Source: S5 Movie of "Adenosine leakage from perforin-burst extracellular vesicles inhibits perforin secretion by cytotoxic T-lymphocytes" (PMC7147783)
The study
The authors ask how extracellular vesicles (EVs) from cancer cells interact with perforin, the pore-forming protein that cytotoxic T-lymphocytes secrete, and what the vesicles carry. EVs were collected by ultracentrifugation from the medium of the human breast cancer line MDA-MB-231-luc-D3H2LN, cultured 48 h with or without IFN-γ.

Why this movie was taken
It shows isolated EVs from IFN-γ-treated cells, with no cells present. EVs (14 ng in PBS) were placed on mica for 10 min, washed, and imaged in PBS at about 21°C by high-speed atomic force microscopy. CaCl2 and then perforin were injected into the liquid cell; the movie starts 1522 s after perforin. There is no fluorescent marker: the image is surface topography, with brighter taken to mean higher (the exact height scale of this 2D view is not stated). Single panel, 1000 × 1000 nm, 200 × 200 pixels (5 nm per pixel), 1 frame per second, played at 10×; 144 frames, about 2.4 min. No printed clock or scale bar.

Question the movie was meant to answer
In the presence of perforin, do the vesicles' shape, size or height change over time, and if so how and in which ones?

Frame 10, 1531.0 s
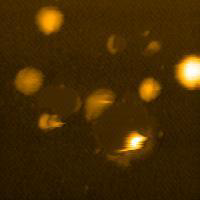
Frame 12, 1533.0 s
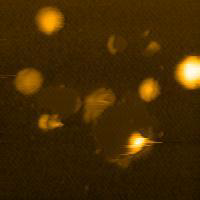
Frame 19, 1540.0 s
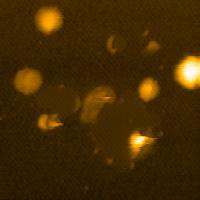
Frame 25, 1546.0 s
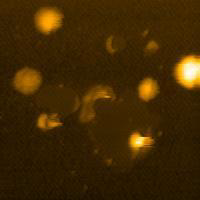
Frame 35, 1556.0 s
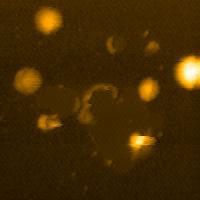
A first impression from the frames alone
Two-stage failure: fast deflation to a low sac, a pause, then a rounded hole that widens and leaves a hook-shaped rim without a matching pile-up of membrane. Seen: the dome drops at 1531-1533 s to a cap still well above the flat sheets. It holds for several seconds, and from about 1538 s it opens by a notch that grows over some 20 s. The rim narrows without becoming taller. Established: on mica, a ruptured adhering vesicle often opens quickly into a bilayer patch. Inference: a leak large enough to empty the sac but too small to run open fits a pore or a small pinned defect. The upper bilayer then drains around its edge into the lower one. The slow second stage suggests drag from membrane proteins or attachment between the leaflets. Separating leak from opening is useful because pore formation and mechanical tearing should differ in exactly this way.

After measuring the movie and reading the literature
Vesicle flattens first, then peels open slowly
A cancer-cell vesicle beside a larger one that had just burst flattened within about six seconds to a third of its height, held for about five seconds, then opened from the side facing the burst neighbour over about 30 seconds, leaving a hook-shaped rim; two of five opening vesicles in the movies paused like this, and the cause (perforin, neighbour or microscope tip) is untested.

Two of the five vesicles that open in these movies lose height, pause, and only then open: this one and the S3 vesicle. Three do not: both S2 vesicles and the large S5 vesicle. The tests that would give the cause, forced rupture without perforin and liposomes with perforin, cannot be run here.

What is seen: the vesicle stands 32-36 nm high until frame 9, sinks to about 10.6 nm by frame 15, stays at 10.5-11.2 nm to frame 19, then falls to the 3-4 nm of a flat sheet. A nearby vesicle barely changes, and the overlapping S4 movie shows the same event. The first stage is as much spreading as emptying: the footprint grows 22% while apparent volume falls about a quarter. The opening is a notch from the side facing the large vesicle, whose sheet arrived a few seconds before. It takes about 30 s, with jumps. Contrary to the first reader, the rim thickens: a 21-22 nm ridge forms and is lost, one lobe thickens, and a knob appears at frame 42. Many edges are streaked along the scan line, so the tip was probably moving membrane (inference).

The cause is untested. Contact with the burst neighbour fits the timing here, but in only 1 of 6 failing vesicles. Against it, the second S2 vesicle lay beside a burst one for about 140 s, S3 had no burst neighbour, and an older sheet beside the small vesicle did nothing. Perforin is also possible, but at least 1 of 3 vesicles in the calcium-only S1 movie falls from about 58 to 35 nm without it, and no pore was resolved. The authors concede that AFM settings destroyed EVs. I put contact at about 40%, perforin 30%, tip 25%. Protein drag in the slow stage cannot be judged.

The paper already reports shrinkage before bursting, shows the same order in Fig 1B, and includes this vesicle, unremarked, in S2A Fig. I did not open S3 Fig, which gives EV diameters from AFM. Stepwise rupture into patches is known for giant vesicles, and surface flattening with volume loss is described for EVs. What is left is one vesicle's measured time course: ordinary, with a brief pause worth repeating on isolated vesicles at matched force, with and without perforin.

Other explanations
1. Perforin leak, then a separate opening (first reader; near the paper's view): about 30%. For: S3 repeats the plateau after perforin; none of 3 S1 vesicles bursts. Against: no pore is resolved and the authors say AFM could not reveal perforin polymerisation; 1 of 3 S1 vesicles drops from about 58 to 35 nm in 300 s without perforin; S2 vesicles with perforin show no prior loss. S1 is also vehicle EVs and short, so its lack of bursting is weak evidence.

2. Tip damage or tip-driven peeling as the main cause: about 25%. For: streaks, ridge and jumps; 'Depending on the setting of AFM, EVs were destroyed'. Against: the small vesicle survived over 50 s of scanning in S4, other vesicles survive all 144 frames, and a plateau under constant scanning needs explaining.

3. Slow second stage from protein drag or leaflet attachment: untested, can accompany any of the above. Rim pieces stay unchanged to the end, which fits pinning, cargo or adhesion equally.

4. Drift, scaling or splice artefact: under 3%.

Mixtures are likely; the percentages rank the main trigger.

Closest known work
Nearest opened: PMC7147783 (source, passages; Fig 1B). Same: shrink, then hole, then hook rim. Differs: shrinkage there takes minutes. New here: only the measured time course of one vesicle (6 s drop, 5 s pause, 30 s opening) and its position beside a burst neighbour.
PMC9097520 (opened in passages): giant vesicles rupturing on glass into heart-shaped or circular patches; lipid vesicles often fuse in a cascade. Same: surface-driven rupture, sometimes stepwise. Differs: micrometre scale, no perforin.
PMC7396484 (opened in passages): vesicles spreading on a surface at constant area lose volume. Same: flattening without a toxin. Differs: no opening time course.
Listings only, not opened: PMC2680641 (liposome rupture on silica), PMC4841516 (listeriolysin O by HS-AFM), PMC6804747 (perforin pores by AFM).
PMC1861791 (giant vesicle rupture pathways): tried, not in the open collection.

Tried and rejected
Drift, splicing or display scaling as the cause: rejected. 'No pile-up': rejected. Height loss as a mark of perforin: weakened by S1. Neighbour contact as a general trigger: rejected, 1 of 6. Membrane balance: sheet plus cap area rises about 5,000 nm2 between frames 15 and 47 while the cap loses about 10,600 nm2; the sheet edge is near noise and the large vesicle contributes, so drainage of the upper layer into the lower is neither shown nor excluded. Tracking failures: one S1 run jumped vesicle after frame 240 (regional peak used; its high value at frame 271 is unexplained and I left it out), and S3 tracking drifted after frame 469 (fixed points used).

